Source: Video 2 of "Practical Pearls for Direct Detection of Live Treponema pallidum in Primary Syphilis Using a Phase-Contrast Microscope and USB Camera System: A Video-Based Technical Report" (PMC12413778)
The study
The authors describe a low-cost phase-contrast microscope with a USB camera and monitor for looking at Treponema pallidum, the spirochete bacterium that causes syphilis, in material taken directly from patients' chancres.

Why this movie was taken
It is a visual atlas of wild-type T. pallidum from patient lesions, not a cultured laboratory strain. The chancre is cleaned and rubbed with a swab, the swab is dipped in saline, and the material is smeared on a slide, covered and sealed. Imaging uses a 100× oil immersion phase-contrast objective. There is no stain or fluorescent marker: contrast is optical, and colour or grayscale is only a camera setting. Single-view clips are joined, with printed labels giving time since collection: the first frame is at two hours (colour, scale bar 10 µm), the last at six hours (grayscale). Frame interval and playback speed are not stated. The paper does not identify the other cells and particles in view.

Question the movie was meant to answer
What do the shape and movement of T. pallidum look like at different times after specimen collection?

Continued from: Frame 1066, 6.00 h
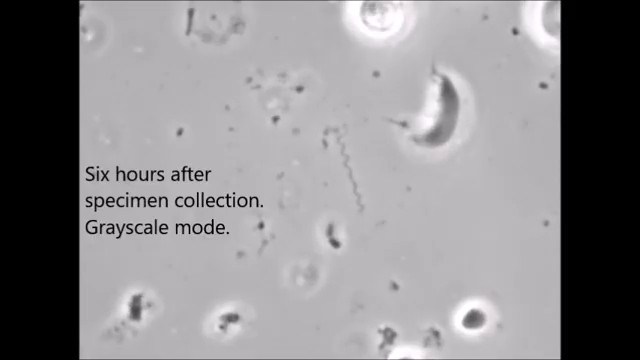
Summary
*T. pallidum* moves by rotating flagella enclosed beneath its outer membrane, which, from other work, drive waves along the flexible cell body. Throughout this movie, wild-type cells from chancres kept that wavy body in saline, from the printed two hours to six hours. The two-hour cell reversed its bow repeatedly and advanced about 5–6 µm lengthwise. At three hours one cell flexed in place, while a short cell, about 9 µm, probably rolled and advanced about 2 µm. At four to five hours, cells in one re-imaged field bowed, crossed, nested side by side, bent together and became a looped tangle. Other four- to five-hour cells flexed by up to about 1 µm without travelling. Two six-hour fields showed intact waves, no travel and almost no bending. Neighbouring particles usually stayed put, so bulk flow is unlikely, but thermal motion could explain the smaller movements. Waves and apparent lengths often changed with focus or tilt, so those changes do not show remodelling.

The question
The movie answers this partly. Shape is answered well: treponemes are slender, regularly waved filaments, spanning about 9–18 µm singly, straight or gently bent, with waves persisting at printed four, five and six hours (frames labelled 2.92, 4.94 and 6.00 h). Movement is answered less well. Bending with steady travel is clear in the two-hour clip (labels 2.00–2.33 h), probable swimming appears at printed three hours (5.30–5.61 h), and flexing persists at printed five hours (2.92 and 4.13 h). At printed six hours one cell's free half shifted by only about 0.3 µm (4.55 h) and the other showed nothing (6.00 h). The clips are out of order, mostly show different cells and lack frame intervals, so they give neither speeds nor proof that motility declines with time.

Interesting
First, cells paired lengthwise and bent as one at printed four and a half hours (label 3.76 h), then the group became a looped tangle by five (3.92 h). Tangled clusters and ring shapes are also described in culture and in rabbit tissue extracts (PMC6020297). Interlocking waves, adhesion or flow coupling could hold them. The association is fairly certain, its cause is not. Timed three-dimensional imaging with membrane labels, and optical tweezers to pull pairs apart, could test this.

Second, several cells kept one end or the mid-body beside a particle while the rest flexed, suggesting tethering. Confidence is moderate, because overlap can mimic contact. Gentle flow, or tweezers moving the particle, should drag a tethered cell; blocking adhesins would test the mechanism.

Third, six-hour cells kept their waves with almost no visible movement, so architecture may outlast motor activity. Confidence is low, with two short clips. Following the same cells with timed frames, a membrane-potential dye and low-oxygen, nutrient-rich medium would separate pausing, adhesion and energy loss; killed cells would give the thermal baseline.

